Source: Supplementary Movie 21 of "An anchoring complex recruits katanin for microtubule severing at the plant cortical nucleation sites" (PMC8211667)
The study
The authors film cortical microtubules in living, non-dividing Arabidopsis thaliana epidermal cells. They compare wild type with mutants lacking katanin or the proteins Msd1 and Wdr8, and follow new (daughter) microtubules that form on the sides of existing (mother) microtubules.

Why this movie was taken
It shows the ktn1 mutant, which is defective in the p60 catalytic subunit of katanin, for comparison with a wdr8 ktn1 double mutant. Green is mCherry-TUB6 (tubulin, microtubules); magenta is MZT1-GFP, a component of the γ-tubulin ring complex that nucleates microtubules. Colours are display colours. Single panel, spinning-disk confocal, cotyledon pavement cell, one frame every 2.5 s; the printed clock runs from -105 to 1090 s. Time zero is the appearance of the MZT1 particle being followed. Open and closed arrowheads mark absence and presence of that particle; yellow and white arrows, if shown, mark daughter plus and minus ends. Scale bar 2 µm.

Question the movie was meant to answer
In a cell without working katanin, what happens over time to a daughter microtubule and the MZT1 particle at its nucleation site?

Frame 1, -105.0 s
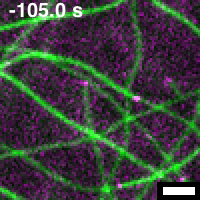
Beneath the plasma membrane of this non-dividing pavement cell, cortical microtubules form a flat network without a centrosome. New ones arise mostly where γ-tubulin ring complexes, containing MZT1, dock on the side of an existing mother microtubule and template a daughter, either as a branch or parallel to the mother. In wild-type cells, katanin commonly severs the daughter at this site; its plus end keeps growing while the freed minus end can shorten, and the complex usually leaves. The ktn1 mutant lacks working p60, so the test is how long daughter and complex stay together without that cut.

The network is now established but sparse and crisscrossed. Tubulin signal is strong in some tracks, probably bundles, and weak in others, perhaps single microtubules. A few MZT1 particles stand out from the diffuse background. One sits at the end of a faint microtubule beside a thin diagonal one, as expected of a nucleating complex capping a minus end on its mother, though one frame cannot show polarity. Another lies where a bright track abruptly dims, consistent with one bundle member starting or ending there. By the clock, the followed particle will not appear for another 105 s, so these are other, earlier complexes.

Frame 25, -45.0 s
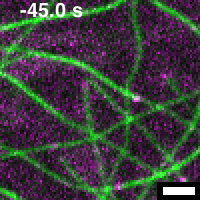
Individual plus ends are probably switching between growth and shrinkage, remodelling the array from its ends. The thin diagonal microtubule, which had joined the upper bundle, lost its far end between about -95 and -75 s, shrinking past the MZT1 particle beside it; the bundle thinned where it had run. By -45 s it had regrown almost to the particle, as expected of catastrophe and rescue. The long lower bundle dims over several micrometres from about -65 s, consistent with one member depolymerising quickly while another persists. A new thin microtubule extends from the lower crossing by roughly 1.5-2 µm in 20 s, a typical plant plus-end growth rate.

MZT1 stays at the end of the vertical microtubule even while the diagonal is absent, which supports minus-end capping but suggests the particle does not depend on that presumed mother. MZT1 also persists at the upper bundle's step in brightness. Neither associated microtubule visibly detaches, as expected without katanin, though one minute is a short test.

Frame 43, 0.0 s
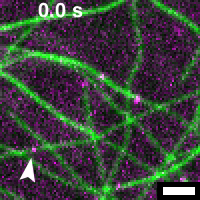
A γ-tubulin complex has probably just docked on the side of a faint, near-horizontal mother microtubule: the followed MZT1 particle appears there at 0 s, beside an existing branch point. No daughter is visible yet, so it marks a candidate nucleation site. A second MZT1 particle docked on the upper bundle about 5 s earlier, also without a daughter so far. Docking does not guarantee a microtubule: an earlier particle on the same mother, present from about -55 s, was gone by -30 s and left no daughter I can attribute to it.

Complexes can also leave here without p60. A short, thin microtubule beyond the upper bundle and the MZT1 particle at its end both fade at -42.5 s and are gone by -40 s.

The thin microtubule from the lower crossing reached this mother by about -37.5 s, passed over it and kept growing, about 4 µm in 45 s. That crossover stays intact; in wild type, katanin also cuts at crossovers (PMC10095862). The diagonal microtubule regrew and rejoined the upper bundle, while the lower bundle re-brightened up to its crossing, probably after rescue of one member.

MZT1 persists at the vertical microtubule's end and the upper bundle's step, consistent with stable minus-end capping without katanin.

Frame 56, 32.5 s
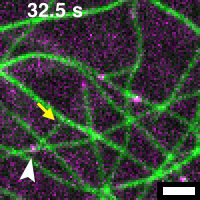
The docked γ-tubulin complex has nucleated: a branched daughter grows from the followed MZT1 particle at roughly 30° to its mother, a little shallower than the roughly 40° typical of plant branches (PMC10095862). No daughter is evident at 10 s. A short one is present by 15 s, and by 32.5 s it is about 2 µm long, has passed over a neighbouring microtubule and its plus end is near the long lower bundle. That is about 4-5 µm/min, typical plus-end growth. MZT1 stays at the base, as expected while the complex caps the minus end; 15-20 s is too early to test detachment.

The second MZT1 particle, which docked on the upper bundle at about -5 s, nucleates in parallel. A branch at about 45° to the bundle shows by 15 s and reaches the curved vertical microtubule by about 22.5 s, so docking preceded growth by about 15-20 s at both sites.

The older bundle member ending at the brightness step shrinks rapidly after about 15 s, over several micrometres, leaving a short stub at its MZT1 particle. This supports that end being the capped minus end and the opposite end being the depolymerising plus end.

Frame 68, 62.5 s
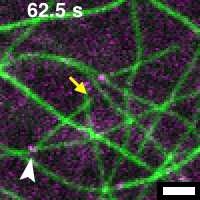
The followed daughter keeps elongating while its minus end stays at the nucleation site. MZT1 remains at its base as the plus end advances from about 2.4 to 4.7 µm in 30 s, again 4-5 µm/min. It crosses the long lower bundle by about 45 s and meets the vertical microtubule at about 55-60 s. The base and bundle crossover stay intact, though detachment needs longer observation.

The neighbour this daughter had crossed depolymerises back toward the lower crossing, leaving the daughter in place, so the daughter does not need it for support.

At the upper bundle's brightness step, the stub of microtubule collapses onto its MZT1 particle, which dims at 37.5 s and is gone at 40 s. Complete depolymerisation probably released this complex, a route that needs no katanin cut. The second MZT1 particle on that bundle persists as its daughter passes the curved microtubule and reaches about 5 µm.

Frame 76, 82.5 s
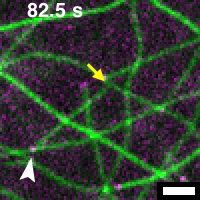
The followed daughter keeps growing from its capped base and crosses the cortex without being cut. MZT1 remains at the nucleation site while the plus end advances from about 4.7 to 6.2 µm, still near 4.5 µm/min. The daughter passes straight over the vertical microtubule. Base and crossovers stay intact, and the tip now reaches the second MZT1 particle on the upper bundle, whose own daughter has grown to about 6.5 µm.

The thin diagonal microtubule undergoes another catastrophe. It retreats from the upper bundle after about 65 s and is essentially gone by 80 s, leaving the bundle thinner. A newer microtubule that had grown across its path also vanishes. MZT1 collects where the two crossed for only about 10-15 s, to 75 s, and is gone by 77.5 s, too brief to tell an abortive docking from a complex released as both microtubules collapsed. MZT1 still sits on the vertical microtubule's end despite losing the diagonal again, strengthening the case for mother-independent capping.

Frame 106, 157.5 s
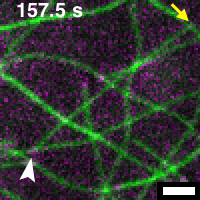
The followed daughter continues in sustained plus-end growth, doubling from about 6.2 to 12.6 µm while still anchored at its base. Growth averages about 5 µm/min, slightly faster after about 95 s. Its tip meets the daughter from the second MZT1 particle at a shallow angle and runs beside it, so the tubulin signal strengthens along the shared stretch. By 145 s the two have diverged beyond it. They may have been briefly bundled by crosslinkers such as MAP65, but simple close overlap would look the same. The tip now approaches the thick bundle at the edge of the field.

MZT1 is clear at the nucleation site through 132.5 s, then weak at 145 and 157.5 s. Two other MZT1 particles are also dim at 157.5 s, so this is not yet evidence of release. The daughter remains continuous to its mother, with no cut or minus-end retreat after more than two minutes.

The long lower bundle thins past its crossing by 157.5 s, probably another member depolymerising, while a thin microtubule appears parallel to it.

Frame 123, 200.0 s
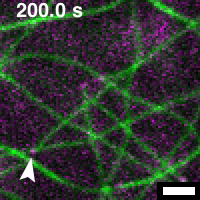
The γ-tubulin complex still caps the followed daughter's minus end at 200 s. MZT1 is clear again at the base from 165 to 180 s, so its dimming at 145-157.5 s was not release, probably just focus or noise. The daughter reaches the thick bundle, where its plus end can no longer be told apart. Without p60, daughter and complex have stayed at the nucleation site for about three minutes.

The second MZT1 particle's daughter undergoes catastrophe: its stretch beyond the overlap fades and is lost between about 185 and 200 s, nearly 4 µm, fast enough for plus-end depolymerisation. Its particle and proximal segment remain, showing that minus-end capping does not prevent shrinkage from the other end.

The long lower bundle's lost member keeps retreating until about 180 s, leaving a thin survivor. The parallel microtubule grows oppositely at roughly 5 µm/min, reaching the followed daughter. Beside the nucleation site, another track brightens progressively past the base, probably as a microtubule grows along it.

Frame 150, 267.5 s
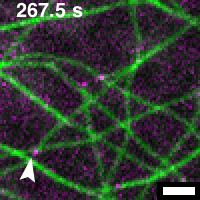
The second MZT1 particle keeps its site while its daughter is almost completely lost and then regrown. The daughter's catastrophe continues until about 210 s, when hardly any tubulin remains beyond the particle, yet MZT1 stays. From about 215 s a microtubule grows out again, at about 4 µm/min, and by 267.5 s it runs along the followed daughter's track beyond their meeting point, making that track brighter. A rescued short stub or a new microtubule from the same complex would look alike here; either way, the retained complex marks a place where polymer is quickly rebuilt.

The followed daughter keeps its minus end at the nucleation site for more than four minutes after docking. MZT1 fluctuates at its base but is distinct at 222.5, 255 and 267.5 s, and the daughter can still be traced across intact crossovers. Neither a cut nor minus-end retreat is visible, consistent with loss of the p60-dependent release route.

The long lower bundle brightens progressively toward its crossing, probably as a member regrows along it. Near the MZT1-capped vertical microtubule, a thin microtubule extends from 245 s, probably the parallel one resuming growth after a pause. By 267.5 s it meets another microtubule growing from beneath the upper bundle, forming an angled junction.

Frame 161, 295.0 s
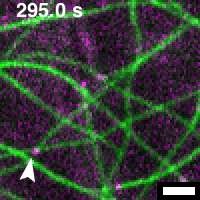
Two microtubules that met at an angle have merged into one smooth, stronger track, probably by zippering together. Beside the MZT1-capped vertical microtubule, the kinked junction rounds into an arc by 272.5 s. Strong tubulin signal then spreads from beneath the upper bundle toward the vertical microtubule, reaching it by about 290 s. That suits a plus end growing along its partner after alignment. Because the two approached from opposite directions, this may be an antiparallel overlap, the arrangement MAP65 proteins typically crosslink.

The long lower bundle loses its regrown member again. It is strong through 285 s, then thins back from the crossing over more than 2 µm by 295 s, fast enough for catastrophe. A faint microtubule beyond that crossing also loses its far end.

The followed daughter takes no part in this turnover at its base. MZT1 still marks its nucleation site almost five minutes after docking, with no detachment or minus-end retreat, while the second particle's regrown daughter keeps extending along the followed one toward the field edge.

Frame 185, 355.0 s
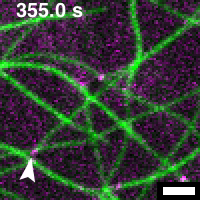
The zippered arc is being extended, probably by a plus end growing along an existing microtubule. Its strong tubulin signal ends just past the vertical microtubule's MZT1-capped end at 305-315 s, then spreads along a thin track beyond, about 3 µm farther by 355 s. That pace, 4-5 µm/min, fits plus-end growth, and the track offers a ready guide. The long lower bundle also re-brightens to its crossing, another probable regrowth.

Tubulin is lost elsewhere. Near the far end of the followed daughter, the thick bundle at the field edge thins, and the track continuing from it retracts by 355 s, consistent with catastrophe of a shared member. Meanwhile a neighbouring microtubule strengthens down to its junction with the daughter's track and beyond it.

The daughter remains continuous with its base across intact crossovers almost six minutes after docking, and MZT1 stays distinct there throughout. The second MZT1 particle also persists, so minus-end anchoring outlasts repeated plus-end turnover without p60.

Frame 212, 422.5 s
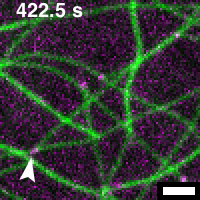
A new γ-tubulin complex nucleates on the followed daughter, or on a microtubule sharing its track. MZT1 docks on the daughter's distal track at about 380 s, and by 392.5-402.5 s a thin branch has grown from it to the field edge, so a daughter's track can itself serve as a mother.

Without p60, the followed daughter is still held by its minus end seven minutes after docking: MZT1 persists at its base, and the daughter runs unbroken from there across its crossovers.

Turnover is concentrated at plus ends. The zippered arc loses most of its strong tubulin signal. Loss starts at its far, curved end around 400 s, sweeps past the capped vertical microtubule's end by about 410 s and continues down the extended track by 422.5 s, roughly 25 µm/min. That suits plus-end catastrophe. It runs in the same direction as the earlier extension instead of retracing it, so the collapsing member is probably the one that grew up to the arc from below, leaving the other as a thin survivor. This supports the antiparallel overlap proposed before.

The neighbouring microtubule grows down across the daughter's track and reaches the arc by about 390 s, while the long lower bundle strengthens another 2 µm, to the mother.

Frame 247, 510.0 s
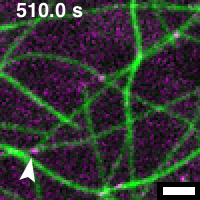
The followed daughter remains attached at its nucleation site without p60: MZT1 still marks its base at 510 s, 8.5 minutes after docking, and the daughter is continuous through its crossovers. The second MZT1 particle and the distal one keep their branches too.

Around them, plus ends keep turning over. The thin survivor of the arc collapses between about 422.5 and 437.5 s, losing roughly 10 µm. This loss sweeps back from the tip of the extended track toward the upper bundle, retracing the way that member grew and running opposite to the collapse before it. Two collapses in opposite directions are what an antiparallel pair would give. The vertical microtubule and its MZT1 cap outlast the arc, so they did not need it, although MZT1 there is weaker by 510 s.

The long lower bundle's member grows past the mother after about 450 s and crosses the neighbouring microtubule by 480 s. Between 495 and 510 s it undergoes catastrophe and retreats beyond the mother. The neighbour meanwhile extends down to the lower curved bundle. Another microtubule grows in at 5-6 µm/min and meets the followed daughter near its base by about 515 s.

A thin microtubule also grows in to the daughter's distal track, beside the MZT1 particle that already bears its own branch.

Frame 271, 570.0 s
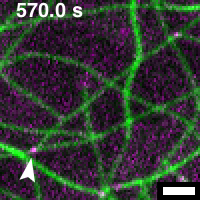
The second γ-tubulin complex is losing its site as its daughter collapses. The daughter's tubulin along the shared track and then near its base drops away between about 555 and 567.5 s, and MZT1, strong until 565 s, falls to near background by 570 s. The complex had held that daughter for about 9.5 minutes and dims only after the microtubule has shrunk back to it, so complete depolymerisation probably releases it without a p60 cut.

The followed daughter, whose track the lost one shared, stays attached: MZT1 still marks its base at 570 s, and the daughter runs unbroken through its crossovers.

Elsewhere, the strong member of the long lower bundle completes its collapse by about 530-540 s, leaving a thin survivor. The neighbouring microtubule also undergoes catastrophe, retreating about 5 µm from the lower curved bundle by 540 s. It is then probably rescued, regrowing more than 2 µm by 570 s, while a thin microtubule persists along much of its path.

The microtubule that met the daughter near its base grows across it and reaches the vertical microtubule by 550 s, with no visible severing there. At the daughter's distal track, the microtubule that grew in beside the MZT1 particle crosses over and extends beyond at about 5 µm/min.

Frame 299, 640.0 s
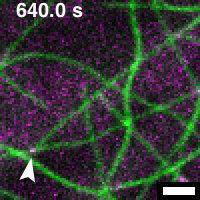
The second γ-tubulin complex has left for good: MZT1 is at background on the upper bundle from about 572.5 s, and no branch remains there. The followed complex meanwhile still holds its daughter without p60. MZT1 marks the base throughout, now almost 11 minutes after docking, and the daughter runs unbroken to the array beyond. The two sites differ in what their daughters did: one collapsed back to its complex, the other did not.

The microtubule that had crossed the daughter and reached the vertical microtubule undergoes catastrophe. It retreats past the daughter by 582.5 s and is gone by about 587.5 s, at roughly 40 µm/min. It shrinks from its previously growing end, leaving the daughter intact. The long lower bundle's thin survivor instead shortens slowly from the daughter, about 1 µm over the interval. That could be slow plus-end loss but better fits minus-end shrinkage.

Growth replaces this polymer. A thin microtubule extends from the lower curved bundle at about 5 µm/min, crosses the neighbouring microtubule by 617.5 s and nears the daughter by 640 s. No MZT1 is clear at its origin. The neighbour regrows to the lower curved bundle, supporting its rescue. MZT1 weakens at the vertical and distal sites by 640 s as background rises, so that is not evidence of release.

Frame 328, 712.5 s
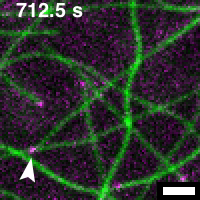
Another complex leaves as its daughter disappears. The branch from the distal MZT1 particle is lost between 700 and 705 s, and MZT1 there, weaker but present until then, is at background by 705 s, about 5.4 minutes after docking. The followed pair outlasts it: MZT1 fades at its base at 687.5-700 s but is distinct again by 712.5 s, almost 12 minutes after docking, and the daughter runs unbroken from its base.

MZT1 arrives somewhere unusual: at about 705 s a bright particle appears on the lower bundle survivor's receding end, which carried none before. The end shortened only about 0.5 µm over the interval, slow enough for a minus end, so this is probably a complex binding an old, free minus end and not its original nucleator.

The thin microtubule nearing the daughter at 640 s probably keeps growing across it without severing it. It joins the upper arc by about 665-675 s, at roughly 6 µm/min, then leaves the arc on a straighter path. Another microtubule enters the field at about 5 µm/min. Tubulin signal also spreads inward along the daughter's distal track from the field edge at 4-5 µm/min, as expected of a plus end growing opposite to the daughter, then weakens again by 710 s.

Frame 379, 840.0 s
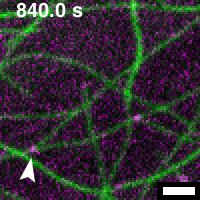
The cortex gains another nucleation site while the followed one persists. A new MZT1 particle docks by 772.5-775 s on the near-horizontal mother, just beyond its crossing with the neighbouring microtubule. A daughter branches from it between 797.5 and 820 s at about 45°, a wider angle than the followed one. MZT1 still marks the original daughter's base 14 minutes after docking, with no cut or release.

The followed daughter now guides a newcomer. A microtubule enters from the field edge at about 770 s, grows at nearly 4 µm/min, meets the daughter by about 830 s and bends along it, strengthening the shared stretch by 840 s.

Old polymer collapses. The neighbour loses its stronger member from the lower curved bundle upward after 797.5 s. The microtubule that had grown through the arc reaches the upper oblique track by 735 s, then is lost between about 820 and 840 s. The loss sweeps from its leading end back toward its origin, as in plus-end catastrophe.

MZT1 rides the lower bundle's receding end until 755 s and is gone by about 760 s. Shortening seems slower while it is there, roughly 0.3 against 0.5-0.8 µm/min, a hint of minus-end protection in one case. A complex can evidently leave this end without p60.

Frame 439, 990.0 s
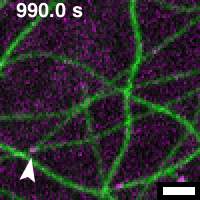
Loss of a whole daughter, rather than a cut, probably releases the newer γ-tubulin complex. Its branched daughter elongates through about 890-915 s, then vanishes between 917.5 and 922.5 s. MZT1 dims with it and is gone by 925 s, about 2.5 minutes after docking. The polymer disappears no later than the complex, as at the second and distal sites. A second, steeper thin microtubule had grown toward this site from the lower curved bundle at about 5 µm/min from about 858 s, so it was an encounter, not another daughter; it collapses in the same few seconds.

The followed pair remains attached: MZT1 still marks the original base at 990 s, 16.5 minutes after docking, with the daughter continuous from it.

Growth resumes elsewhere. The microtubule that bent along the daughter probably leaves it again, crosses the neighbour by about 915 s and reaches the field edge by 987.5 s, at 3-4 µm/min. The neighbour's strong member retreats by 890 s, then regrows across the mother to the lower curved bundle at about 5-6 µm/min, probably guided by its thin survivor. A third microtubule brightens the arc beyond the neighbour back toward it, so plus ends reuse existing tracks.

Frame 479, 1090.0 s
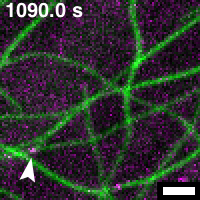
The followed γ-tubulin complex and daughter stay together to the end: MZT1 marks the base at 1090 s, about 18 minutes after docking, with no visible cut or minus-end retreat. This supports p60 being needed for normal release here.

The daughter now guides others in both directions. From about 1040 s, strong tubulin signal spreads along its distal track from the field edge back to the neighbouring microtubule at about 5 µm/min, as expected of a plus end growing opposite to the daughter. A parallel oblique track fills inward similarly. At the other end, the track leading to the nucleation site brightens from about 1040 s, and from 1055 s the basal stretch strengthens outward from the base, advancing more than 2 µm in 30 s and nearly doubling in signal. This probably is a microtubule arriving past the base and growing alongside the daughter with the same polarity; a second nucleation at the retained complex is possible but less likely.

The neighbour's strong member shrinks up from the lower curved bundle after 1022.5 s, then regrows about 2 µm by 1090 s. Beyond it, the arc's member retreats, recovers by about 1057.5 s and is largely lost again. Dynamic instability therefore continues without p60, while this minus end remains anchored.

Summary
The cell builds its cortical array without a centrosome: γ-tubulin complexes containing MZT1 dock on existing microtubules, template daughters and cap their minus ends, while plus ends grow and collapse. In wild type, katanin detaches daughters at this site (PMC10095862). Here, without working p60, the followed complex docked at 0 s, and a daughter branched from it at about 30° by 15 s. The daughter grew at 4-5 µm/min, crossed other microtubules uncut and passed 12 µm by 157.5 s. MZT1 still marked its base at 1090 s.

Other complexes did the same for shorter times. One docked on the upper bundle at -5 s, nucleated by 15 s, and was lost with its daughter at 555-572.5 s. One docked on the followed daughter's track at 380 s and was lost with its branch at 705 s. One docked on the mother by 775 s and was lost with its daughter at 920-925 s. Around them, two microtubules zippered into an arc by 295 s that collapsed in two opposite sweeps at 400-437.5 s, and later microtubules grew along the followed daughter.

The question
In this cell, daughter and MZT1 particle stay together at the nucleation site for the rest of the movie, about 18 minutes, with no visible cut or minus-end retreat. Nucleation shows at 10-32.5 s; 82.5, 295, 640 and 1090 s show the retained pair. The movie answers this clearly for the followed event, and it agrees with earlier reports that daughters and complexes stay at nucleation sites in katanin mutants (PMC10095862). It answers only partly for ktn1 in general, because it includes no wild-type or wdr8 ktn1 control. MZT1 dimmed at 140-157.5 and 687.5-700 s, so replacement of the complex cannot be excluded. The basal stretch stayed thin until about 1050 s, so overlap hides the daughter's own lattice there only at the end.

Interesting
First, complexes do leave without p60, but with whole daughters. Five MZT1 particles vanished as their microtubules disappeared, by -40, 40, 572.5, 705 and 925 s, and in the best-resolved cases the polymer went first or within one frame. On the upper bundle, MZT1 even survived a near-complete collapse at 210 s and a microtubule regrew. I am fairly sure of this; faster imaging would show whether the last stub or a fixed delay sets the release.

Second, MZT1 stayed at the vertical microtubule's end after its neighbouring diagonal vanished by 80 s and the arc by 437.5 s. The complex may be held by its daughter or the membrane rather than a mother. I am moderately sure, since a faint mother could be missed. Ablating mothers beside capped daughters would test it.

Third, MZT1 bound a receding, probably free minus end from 705 to about 757 s, and shortening seemed slower meanwhile. That suggests γ-tubulin complexes can bind and protect minus ends they did not make. This is a guess from one case; imaging MZT1 with a minus-end marker such as SPIRAL2 would test it.

Fourth, long-lived daughters act as guides. Microtubules joined the followed daughter from its side at 830 s, from the field edge toward its base at 630-690 s and after 1040 s, and outward from its base after 1055 s. I am fairly sure of the growth directions, less so of any MAP65 crosslinking, which a MAP65 marker would test.

